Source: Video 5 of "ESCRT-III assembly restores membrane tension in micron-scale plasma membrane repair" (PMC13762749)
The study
The authors wound the epidermis (hyp7, a large multinucleated syncytium) of living young adult C. elegans with a UV laser, a needle or ultrasound, and study the part played by the ESCRT-III machinery in plasma membrane repair. VPS-32 is the worm ortholog of the ESCRT-III protein CHMP4B.

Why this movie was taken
It follows VPS-32 together with the plasma membrane after a small Micropoint UV laser wound (2–3 µm in the caption, about 1 µm in the text). Worms are immobilised with levamisole on agarose. Top left: myr::mKate2, an epidermally expressed plasma membrane marker (called red in the caption, shown magenta). Top right: VPS-32::GFP, green, from a single-copy transgene under its own promoter. Bottom left: merge. Bottom right: black, with the time after wounding (HH:mm:ss); the first frame has no clock and is probably before wounding. Spinning-disk confocal, one image every 30 s, last clock 01:59:30. Scale bar 10 µm. The wound site is not marked in the two frames seen.

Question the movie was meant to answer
How do VPS-32 and the plasma membrane marker behave over time after a small wound, and how do their distributions relate to each other?

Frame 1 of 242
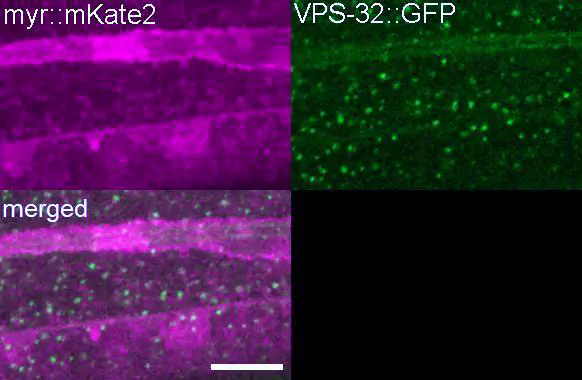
The epidermis appears intact and at rest, with no focal gap in its membrane and no local build-up of VPS-32, which fits a pre-wound frame. Hyp7 is a syncytium: many nuclei share one cytoplasm beneath the cuticle, so a hole in its plasma membrane exposes a very large compartment to ion influx and leakage and must be sealed quickly. Myr::mKate2, anchored to the membrane by its lipid tail, labels long bands with sharp borders separated by a dimmer strip. The narrow, sharply outlined band may be the seam, and the strip beside it lateral hyp7, the region usually laser-wounded (PMC7043892); without a landmark such as muscle this is a guess.

VPS-32 sits in scattered puncta over a faint diffuse background. The puncta are probably endosomes, where ESCRT-III is known to bud vesicles into the lumen, and the background probably includes soluble subunits ready to assemble. Most puncta have no matching bright membrane-marker spot. Because the transgene uses its own promoter, some could lie in underlying tissue.

In wounded mammalian cells, calcium entry can lead to ESCRT-III assembly at the damage, where it helps shed injured membrane (PMC6491720). The laser wound will test whether VPS-32 gathers at the injury here, when, and whether it overlaps or adjoins remodelled membrane.

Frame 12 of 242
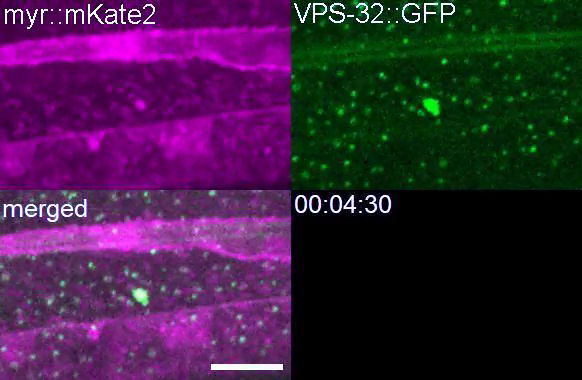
The wound opens and VPS-32 answers within 30 s. At time zero the myr::mKate2 signal of the thin, dim strip falls to about half over a patch nearly 3 µm wide; by 30 s it is back near its former level. This gap marks the wound, but the laser also bleaches the marker, and bleached membrane refills by diffusion, so its filling does not time the sealing.

No VPS-32 has gathered at time zero. At 30 s it forms an uneven loop about 3 µm across over the former gap, before the membrane marker rises above its surroundings. It becomes a lobed patch by 1 min, widest at 1:30, and is still about 2.3 µm across at 4:30. Its display looks saturated, so later growth could be hidden. Calcium entering through the hole may trigger assembly, although in human cells ESCRT-III's CHMP2B was recruited without calcium (PMC13374510). Small puncta crowd round the patch while distant ones mostly remain, so a soluble pool, nearby endosomes or both could supply it.

Myr::mKate2 gathers into a smaller spot, about 1.3 µm, inside the VPS-32 patch. It is faint at 1 min and still brightening at 4:30. Membrane is probably folding, stacking or fusing in at the injury, but bleaching may mask its earliest arrival.

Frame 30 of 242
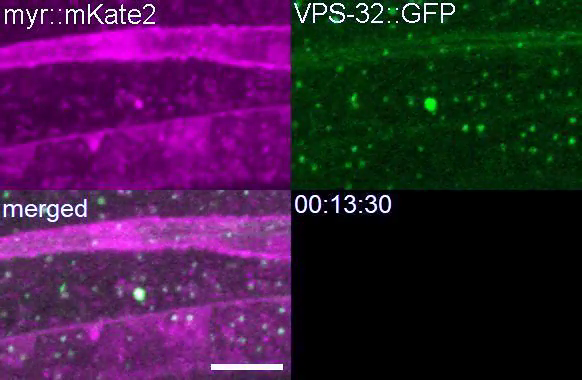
The epidermis keeps VPS-32 at the wound but consolidates it. The irregular patch loses its side lobe mostly between about 6 and 9 min, then rounds up into a body just under 2 µm across by 13:30. The slow shrinkage after the fast build-up suggests a shift from recruitment to remodelling, in which peripheral ESCRT-III is probably disassembled, perhaps by the ATPase VPS-4, or drawn inward as the damaged area contracts. The core still looks saturated, so its VPS-32 content could be changing unseen.

The myr::mKate2 spot persists inside the patch at about 1 µm and stands out more sharply, so the VPS-32 margin around it has narrowed. Injured membrane thus seems to stay condensed at the site, with no visible shedding; sealing remains untested.

VPS-32 puncta beside the wound and elsewhere in the strip have thinned out. Endosomal VPS-32 may be redistributing, but none is clearly seen joining the patch, and bleaching or focus drift could also explain the loss.

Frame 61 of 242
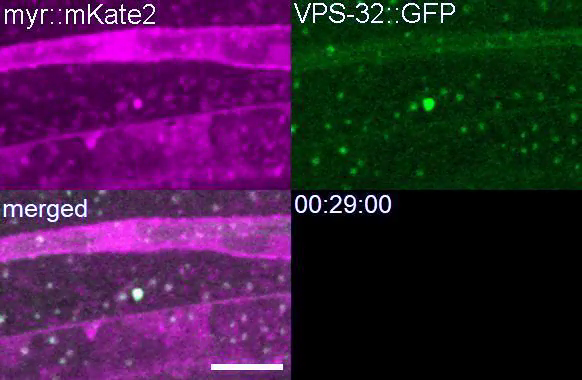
The epidermis has entered a slow, stable phase: VPS-32 remains as one compact body at the wound, about 1.7 µm across at 29 min, with little further shrinkage. Normal ESCRT-III assemblies at a membrane neck typically last seconds to minutes, so this persistence suggests either continual reassembly on membrane that still needs remodelling or a stable scaffold over the repaired site. Trapped, inactive protein is also possible, and the saturated signal hides turnover.

The myr::mKate2 spot, by contrast, becomes rounder and more distinct, mostly after about 20 min, and now fills more of the VPS-32 body, leaving only a thin VPS-32 rim. Membrane is probably still compacting or accumulating there, perhaps as folds or vesicles; none is seen leaving.

Small VPS-32 puncta come and go beside the wound, including a bright one that sits close to the body from about 20 to 23 min, and most have a membrane-marker counterpart, so they are probably endosomes. They keep getting sparser both here and across the strip, although a few are still present at 29 min; bleaching could contribute. No fusion with the body is resolved.

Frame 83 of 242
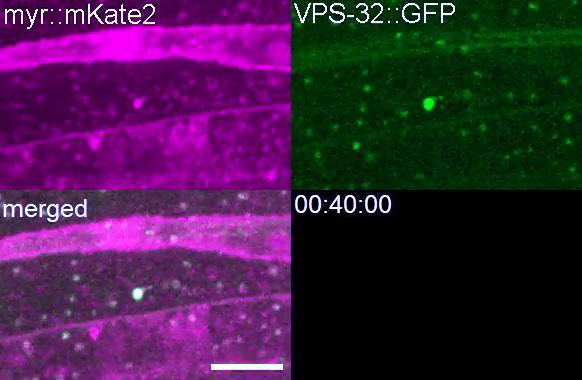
The epidermis still holds VPS-32 at the wound in a compact body about 1.7 µm across, and the membrane spot stays with it, but the site is not inert. A VPS-32 punctum with a clear myr::mKate2 counterpart, probably an endosome, closes in from about 2 µm, touches the body at 32:00–32:30, and a punctum emerges from the contact at 33:00 and is clear of it by 33:30. The body is no larger afterwards. If this is one vesicle, it made a contact of about a minute without lasting fusion, or passed over the body in projection.

On the opposite side a small projection shows from about 37:00, and by 40:00 a thin tail just over 1 µm long extends from the body. Myr::mKate2 shows a fainter matching extension, so the tail probably contains membrane: a tubule being drawn out or removed, or an elongated endosome making contact. ESCRT-III is known to coat and cut membrane necks and tubules, but no scission or release is visible here. Whether the tail lasts will help separate remodelling from a passing contact.

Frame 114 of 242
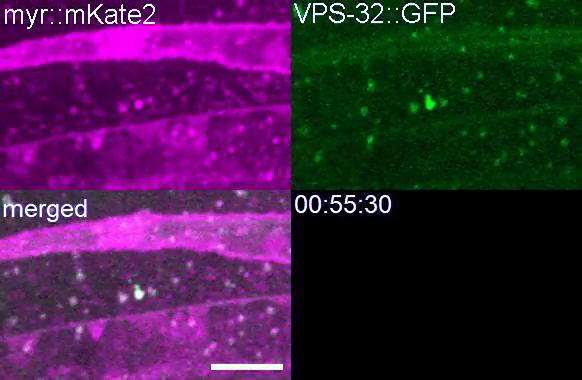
The epidermis loses some VPS-32 from the wound body late in this interval and reshapes what remains. First the tail lengthens until a bead at its tip lies about 2 µm from the body's centre at 40:30–42:00; it is still clear at 43:30 and gone by 44:30, with no departing fragment resolved. A VPS-32 punctum with little membrane marker then sits against the body on that side at 49:00 and moves out to about 3.4 µm by 50:30, which could be release or a visiting vesicle leaving. From 52:00 the body narrows, from about 1.65 to 1.55 µm by 55:30, and grows a lobe with little matching myr::mKate2, while the membrane spot stays about 1.2 µm across.

On the tail's side, myr::mKate2 keeps a short extension through much of 47:00–54:00. By 55:00 a separate membrane spot bearing VPS-32 lies about 2 µm out where the extension had been. Membrane may have budded from the wound site, or an endosome resting against it may have moved away.

The endosome flanking the other side is clearer in both markers and was already present at 48:00, so it more probably arrived and lingered than came off the body.

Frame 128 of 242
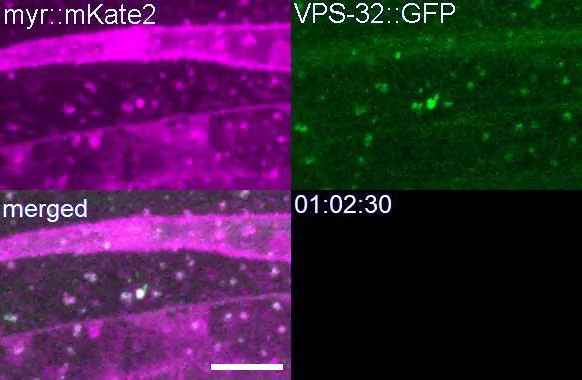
The epidermis trims the VPS-32 body further while the membrane beneath stays put. The lobe stretches out at 57:00–57:30, and at 58:00 a bright punctum lies free, about 1.7 µm from the body's centre, with almost no myr::mKate2. It is gone 30 s later and the body is left smaller, about 1.45 µm across at 01:01:30 against 1.55 µm at 55:30. This is a good candidate for ESCRT-III leaving the site, by fission or by disassembly of the lobe, but a separate vesicle touching and moving off, or rejoining between images, is not excluded; a lobe is back by 59:00.

The body is compact again at 01:01:30, and one minute later a thin VPS-32 projection about 1.5 µm from the body's centre appears. Unlike the tail at 40:00, it has no clear membrane counterpart, and the membrane spot stays round and about 1.2 µm across. It may be VPS-32 on a tubule too thin to detect, or a vesicle that moved between the two channel exposures.

VPS-32 puncta with membrane counterparts remain on both sides, about 2–3 µm away, the fainter one less consistently. Staying for minutes suggests endosomes held near the repair site, perhaps handling its membrane, rather than passing by chance.

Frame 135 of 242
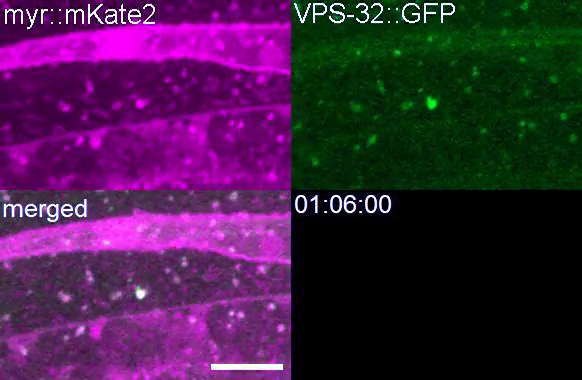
The epidermis takes the VPS-32 projection back into the body, or loses it. The projection is still clear at 01:03:00, is a stub by 01:04:00, and by 01:06:00 only a slight shoulder remains on a compact body. Shortening over two to three minutes with no fragment seen leaving favours ESCRT-III disassembly or retraction, or a touching vesicle moving off or merging, over scission. Like the tail at 40:00, it was a short-lived excursion.

The myr::mKate2 spot stays round until 01:05:30, then has a short, tapered extension at 01:06:00 on the side of the fainter flanking punctum, which is no longer distinct. That endosome may have met the wound membrane. However, puncta across the strip also look different in this frame, so a small tissue or focus shift could produce both changes.

The other flanking punctum persists but lies about 3 µm from the body at 01:06:00, with weaker VPS-32, so any tether is probably loose.

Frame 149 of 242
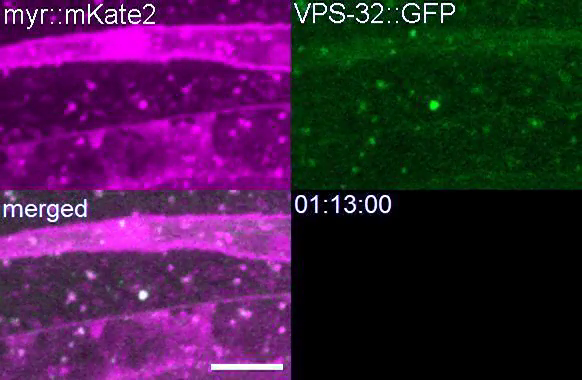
The epidermis brings the repair site to a simpler state: the VPS-32 body loses its side lobes and the neighbouring endosome disappears, leaving one round, isolated body at 01:13:00. The edge first makes two more brief excursions. A VPS-32 lobe with little membrane marker is clearest at 01:07:00, on a different side from the earlier projection, so it is a new excursion; it has gone by 01:08:30. On the other side, a small VPS-32 bump at 01:09:30 coincides with a short myr::mKate2 extension, which also shows at 01:06:30. Membrane is therefore being drawn out or contacted at the same place more than once. Faint VPS-32 puncta lie near the first lobe's position at 01:08:30, but 30 s sampling does not show whether they came from it.

The flanking endosome, about 3 µm away, elongates at 01:08:30, fades by 01:10:30 and is then lost without visibly merging, so it probably moved off or out of focus.

VPS-32 now spans roughly 1.3 µm and nearly matches the round myr::mKate2 spot. ESCRT-III is probably being trimmed from the margin while a core stays on the condensed membrane, although bleaching could also shrink the apparent rim.

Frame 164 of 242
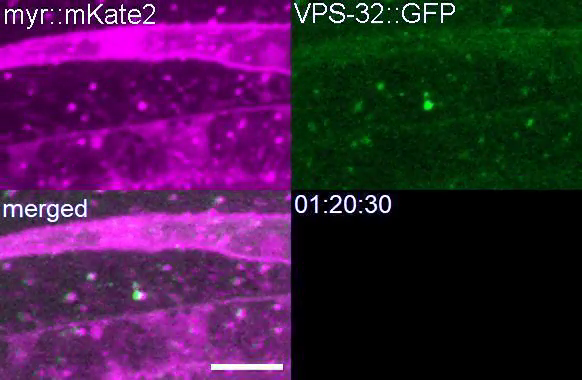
The epidermis continues VPS-32 remodelling at the edge of the wound body. The body is round at 01:14:00, bears a small bump by 01:15:30, and keeps uneven VPS-32 signal on that same side through 01:19:00, with a faint punctum coming within about 1.6 µm at 01:17:30. From 01:19:30 a small VPS-32 punctum stands against the body, about 1.5 µm from its centre, and it is still there, apparently joined, at 01:20:30. The myr::mKate2 spot stays round and about 1.2 µm across, with no clear matching extension. The repaired site therefore probably still exchanges ESCRT-III or contacts small endosomes, over a condensed membrane core that barely changes. Budding is possible, but no release is resolved.

At 01:20:30 the VPS-32 body also lies about 0.7 µm to one side of its membrane spot. This is probably not separation of ESCRT-III from membrane: other puncta in the strip show the same offset in the same direction, as expected if the worm moved between channel exposures.

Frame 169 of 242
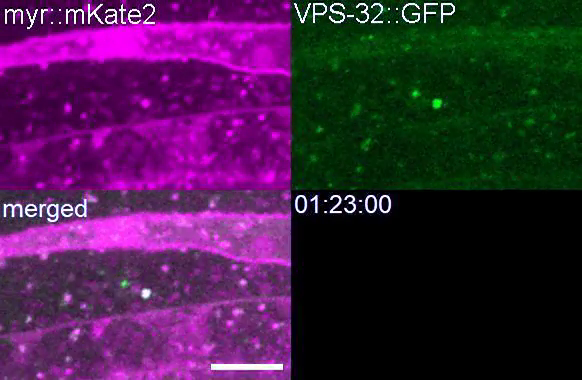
The wound body now has separate VPS-32 and membrane activity on opposite sides of its condensed core. The small VPS-32 punctum stays beside the body, about 1.6 µm from its centre, through 01:22:00 and has drifted to nearly 2 µm by 01:22:30. A second faint punctum has meanwhile stood 4–5 µm away on the same side. At 01:23:00 both are gone and one punctum, about as bright as the two together, lies about 3.4 µm out, between their positions. The simplest readings are that they met, with the near one leaving the wound, or that the far one moved in as the near one vanished; 30 s sampling cannot decide. This is therefore only a candidate for VPS-32 leaving the site. The bright punctum has no clear myr::mKate2 counterpart, although the body's two signals coincide, so it may carry little marked membrane.

On the opposite side, the myr::mKate2 spot extends at 01:21:30, and a small spot sits just over 1 µm from it at 01:22:00, with little matching VPS-32. It is gone by 01:22:30, so brief budding or a passing vesicle are both possible.

The channels realign by 01:21:00, supporting motion as the cause of the earlier offset.

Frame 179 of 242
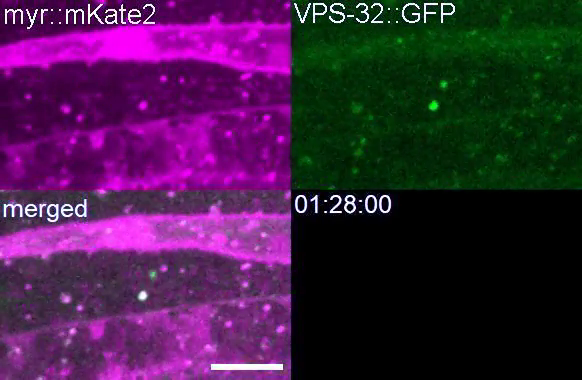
The epidermis keeps a compact VPS-32 body on its condensed membrane, while the VPS-32 punctum that appeared at 01:23:00 moves around it instead of departing. The punctum stays about 3.3 µm away on the same side through 01:24:30, shifts round by about 2 µm over the next minute, and hovers about 2.5 µm from the body until 01:27:00. It then swings out to about 4 µm at 01:27:30 and, still bright, reappears about 4.5 µm across from there at 01:28:00, some 3.3 µm from the body on its other side. The wound body and nearby membrane spots do not make these jumps. If this is one structure, it is probably an endosome carried to and fro along the cytoskeleton, or one lying in a tissue layer that slides relative to the wounded epidermis.

It still lacks a clear myr::mKate2 counterpart although the body's two signals coincide, so motion between exposures is now a poor explanation. The punctum probably carries little marked membrane, or lies in underlying tissue, since the transgene is not epidermis-specific. The wound's membrane spot stays round, about 1.2 µm across, with no visible exchange.

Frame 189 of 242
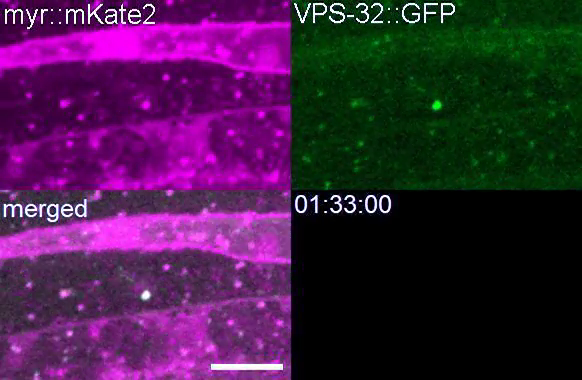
The epidermis loses the VPS-32 punctum that had been circling the wound, leaving the body isolated again. The punctum stays compact and about 3 µm away at 01:29:00 and 01:29:30, still shifting around the body. It is dimmer and drawn out by 01:30:30, a faint smear by 01:31:30–01:32:00, and not distinguishable at 01:33:00. If it is an endosome, it may have left the focal plane while moving, or shed its ESCRT-III coat, as VPS-4 does on endosomes elsewhere. The flanking endosome near 01:08–01:10 also elongated before fading, so these are probably passing visits. No merging is seen, and the saturated body could not report a small gain.

The punctum never acquires a clear myr::mKate2 counterpart. The wound body itself stays about 1.3 µm across over its roughly 1 µm membrane spot. Its VPS-32 therefore outlasts that of its neighbour, consistent with unusually stable or continually renewed assembly on condensed membrane.

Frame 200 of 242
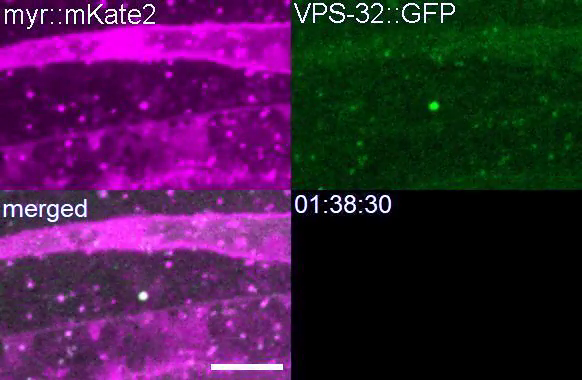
The epidermis keeps the repair site almost unchanged: by 01:38:30 VPS-32 is still a single round body about 1.3 µm across, centred on a myr::mKate2 spot of slightly smaller size. One small VPS-32 punctum appears about 2.4 µm from the body's centre at 01:35:00, holds that place until 01:37:30 and is then lost. It never touches the body and has no membrane counterpart, so it is probably another passing endosome, or one in underlying tissue; no fusion or release is resolved.

About 11 µm away, a membrane-marked structure offers a useful comparison. It carries diffuse VPS-32 that changes shape from frame to frame through 01:38:00 and dims by about a third at 01:38:30, while its membrane signal stays steady. If this is one endosome, its ESCRT-III is probably being exchanged or redistributed, although movement through focus is possible. Beside it, VPS-32 at the wound looks steadier, through stable assembly or continual renewal.

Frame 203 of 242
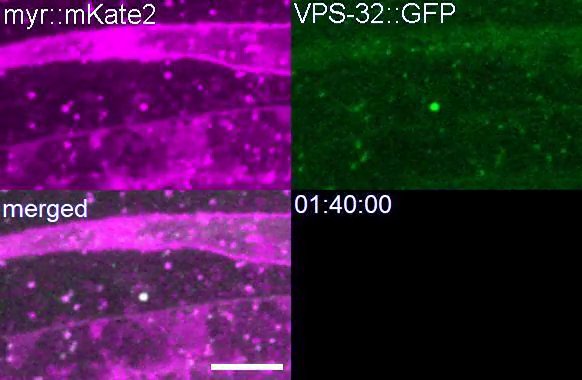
The repair site does not visibly change over these 90 s. VPS-32 stays in one round body about 1.3 µm across, centred on its myr::mKate2 spot, with no lobe, tail or bright neighbouring punctum. ESCRT-III is therefore still retained on condensed membrane 100 min after wounding, well after the fast recruitment phase, though saturation still hides any turnover.

The membrane structure about 11 µm away stays bright, with smaller membrane-marked spots close by. Its VPS-32 remains dim at 01:39:00–01:39:30 but recovers by 01:40:00 as a drawn-out patch on or beside it. The dimming is thus a fluctuation, not lasting loss of ESCRT-III. It probably reflects repeated assembly and disassembly on a cluster of endosomes, or separate vesicles moving through focus. The contrast with the wound is one of steadiness: VPS-32 fluctuates at this structure but stays continuously at the wound.

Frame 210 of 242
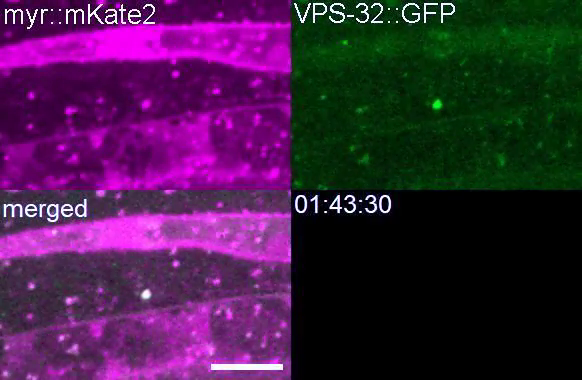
The epidermis still holds VPS-32 in one compact body on the wound's condensed membrane, with no visible loss between 01:40:00 and 01:43:30. The edge is not silent: a faint VPS-32 wisp lies beside the body at 01:40:30–01:41:00, and faint puncta sit about 1.4 µm from its centre on the same side at 01:42:30–01:43:00, with only weak membrane marker. At the end the body is slightly pointed on another side, while the myr::mKate2 spot looks a little elongated, still overlapping it. Renewed edge remodelling, touching vesicles or slight motion could each explain this, and no release or fusion is resolved.

Endosomes in the strip are more mobile than the wound site. A small membrane-marked spot about 8 µm away shifts by roughly 2 µm and becomes brighter, if it is the same vesicle throughout, whereas the wound body moves only about 0.5 µm, probably with the tissue. The wound structure therefore behaves as if anchored, probably at the cell surface.

Faint VPS-32 still lies on the membrane structure about 11 µm away at 01:43:30, further evidence against lasting loss of its ESCRT-III.

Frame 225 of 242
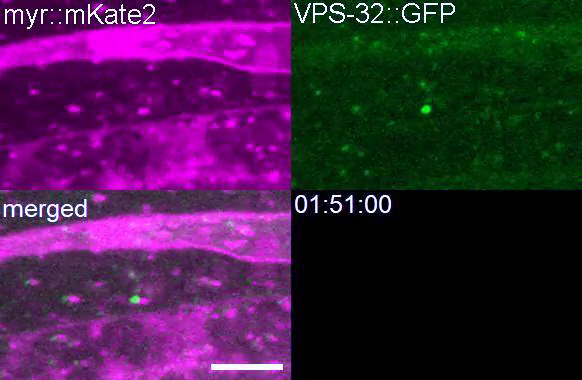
The epidermis still holds VPS-32 at the wound as one body about 1.3 µm across, 111 min after injury. The slight point seen at 01:43:30 remains faintly until about 01:46:30, when the membrane spot is briefly pointed the same way; the body is round by 01:47:00. VPS-32 and myr::mKate2 coincide through 01:50:00. They lie just over 1 µm apart at 01:51:00, but other puncta across the strip share the offset and membrane spots are stretched along one axis, so the worm probably moved; ESCRT-III has not detached from its membrane.

A faint VPS-32 haze appears about 3 µm from the body at 01:46:00–01:46:30, on the side the body points to, gathers into a cluster about 3.5 µm away by 01:48:30 and is still there at 01:51:00, with no clear membrane counterpart. It never visibly touches the body, so a visiting endosome, or one in underlying tissue, is more likely than material released from the wound, though the shared direction leaves release open. In the neighbouring membrane-rich band, a VPS-32 punctum that overlaps marked membrane brightens by 01:47:00 and remains at 01:50:00, showing that strong VPS-32 assemblies still form or move into view away from the injury.

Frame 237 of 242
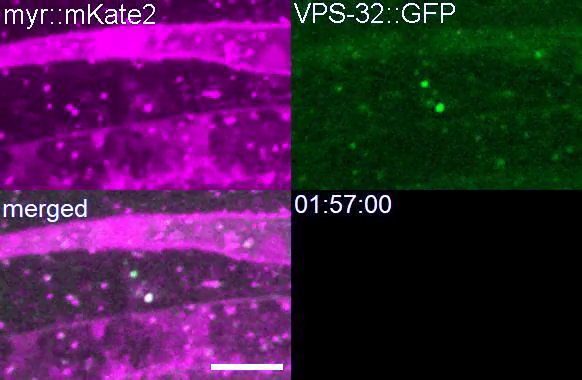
The epidermis builds or gathers a second compact VPS-32 assembly near the wound while the original body persists. At 01:51:30–01:52:30 a smaller VPS-32 punctum, with weak membrane marker, also lies about 2–2.5 µm from the body. The cluster is uneven and drawn out through 01:53:00, and at 01:53:30–01:55:00 a thin, beaded line of VPS-32 spans the gap between it and the body. It condenses into one punctum by 01:54:00 and more than doubles in contrast between 01:51:00 and 01:57:00, staying about 3–4.5 µm from the body. The line may be small ESCRT-III-bearing vesicles or a tubule passing between them, but no direction of transfer is resolved, and the wound body does not visibly shrink. ESCRT-III is probably polymerising on an endosome held here, though one structure rising into focus is possible.

Only faint, broad myr::mKate2 overlaps the assembly, at 01:56:30–01:57:00, so it could still lie in underlying tissue. VPS-32 has been in this area for about 10 min, which weakens my reading of a brief visitor.

The wound body is about 1.2 µm across on its membrane spot. The two realign by 01:52:00, supporting motion as the cause of the earlier offset. Membrane haze lies just beside it from 01:51:30, joined by faint VPS-32 at 01:57:00, possibly small endosomes.

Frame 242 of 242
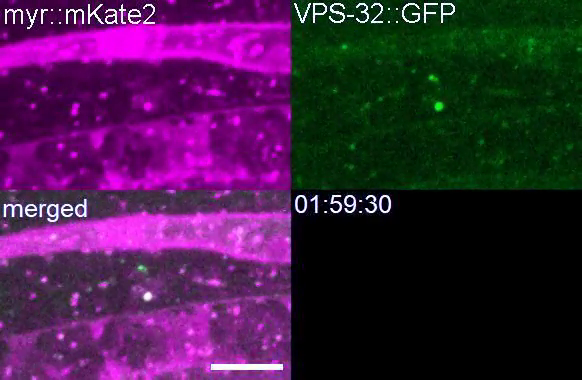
The epidermis ends the movie with ESCRT-III still on the wound's condensed membrane: almost two hours after injury, VPS-32 is one round body about 1.2 µm across, coincident with a myr::mKate2 spot of the same apparent size. Faint membrane haze persists beside it, possibly small vesicles or folds.

The second VPS-32 assembly does not hold its compact form. It widens from 01:57:30, looks two-lobed by 01:59:00, and is dimmer at 01:59:30, having shifted just over 1 µm while staying about 4 µm from the body. It is probably an endosome or cluster losing ESCRT-III or leaving focus, still without a clear membrane counterpart. A faint punctum lies between the two at 01:58:00–01:59:00, and another with membrane marker sits about 2.3 µm away on a different side, but no transfer is resolved.

Overall, VPS-32 arrives within 30 s, trims in steps over about an hour, then persists with its membrane. Whether it scaffolds, remodels or merely remains there, and when the hole sealed, this movie cannot show.

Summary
Hyp7 is a syncytium, so a hole in its plasma membrane threatens a large shared cytoplasm. ESCRT-III polymers are known to bend and cut membrane, and in mammalian cells calcium entry can lead to their assembly at wounds (PMC6491720); calcium was not imaged here. Before wounding, VPS-32 occupied scattered puncta, probably mostly endosomes. At time zero myr::mKate2 fell to about half over a patch nearly 3 µm wide and was back by 30 s, when VPS-32 already formed a loop over the site. A lobed VPS-32 patch followed by 1 min, widest at 1:30. A smaller membrane spot, faint at 1 min, brightened inside it until about 5 min.

The patch lost its side lobe mostly between 6 and 9 min and was about 1.8 µm across by 13:30. The membrane spot became rounder after about 20 min. From about 32 to 83 min, tails, lobes and neighbouring puncta came and went; several looked like contact or release, none was resolved as fusion or scission. VPS-32 narrowed from about 1.65 to 1.45 µm between 50 and 60 min, and to about 1.2 µm by the end, on a membrane spot that stayed near 1.2 µm until 01:59:30. Sealing was not measured.

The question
The movie answers this partly: clearly for timing and overlap, but not for function. VPS-32 is at the site by 30 s (frame 4), when the membrane marker has only returned to baseline; the membrane spot is visible at 1 min and plateaus near 5 min. VPS-32 thus appears to lead, but laser bleaching may hide the earliest membrane arrival. VPS-32 first extends well beyond the membrane spot (frames 5–12), contracts around it (frames 14–30), trims again (frames 104–126) and finally coincides with it (frames 203 and 242). VPS-32 edges change more often than the membrane core (frames 114–169). The offsets at frames 164 and 225 are shared by other puncta, so they are motion between exposures. Saturation hides VPS-32 turnover, and this resolution cannot distinguish folds, vesicles or a plug. One worm without a mutant cannot show whether VPS-32 is needed.

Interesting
1. The epidermis gains many discrete myr::mKate2 spots across the field (frames 1, 114 and 203), while VPS-32 puncta become sparser. Wounding may increase endocytosis or delay membrane degradation. In the study's 20-min bleaching movie of unwounded skin (Video 8), membrane spots do not clearly increase but VPS-32 puncta also dim, so the membrane trend is the better candidate for a wound effect, and the VPS-32 loss may be largely imaging. Test with unwounded worms imaged equally for two hours and RAB-5, RAB-7 and lysosome markers.

2. VPS-32 stays at the wound for two hours, whereas in cultured cells injured membrane is shed within 2–15 min (PMC6491720). The study's bleaching movie of a small wound (Video 9) shows VPS-32 regaining about half its signal in 90 s and most of it within 8–10 min, and the membrane spot recovering similarly, while an unbleached neighbour holds steady. This favours a continually renewed assembly over inert, trapped protein, although the saturated starting signal makes these fractions rough. Test with unsaturated bleaching at 5 and 100 min and VPS-4 inactivation after assembly, alongside a dye-entry assay for sealing.

3. VPS-32 assemblies linger 2–4 µm from the wound. Some carry membrane marker, and one touches the body for about a minute at 32 min; a bright lobe parts from the body at 58 min, and a beaded VPS-32 line spans the gap to a late assembly at 01:53:30–01:55:00. They may be endosomes serving repair or carrying material away. Confidence is low, because several lack marked membrane and could lie in other tissue. Test with epidermis-specific VPS-32, endosome markers and faster 3D imaging, comparing visit rates with unwounded regions.

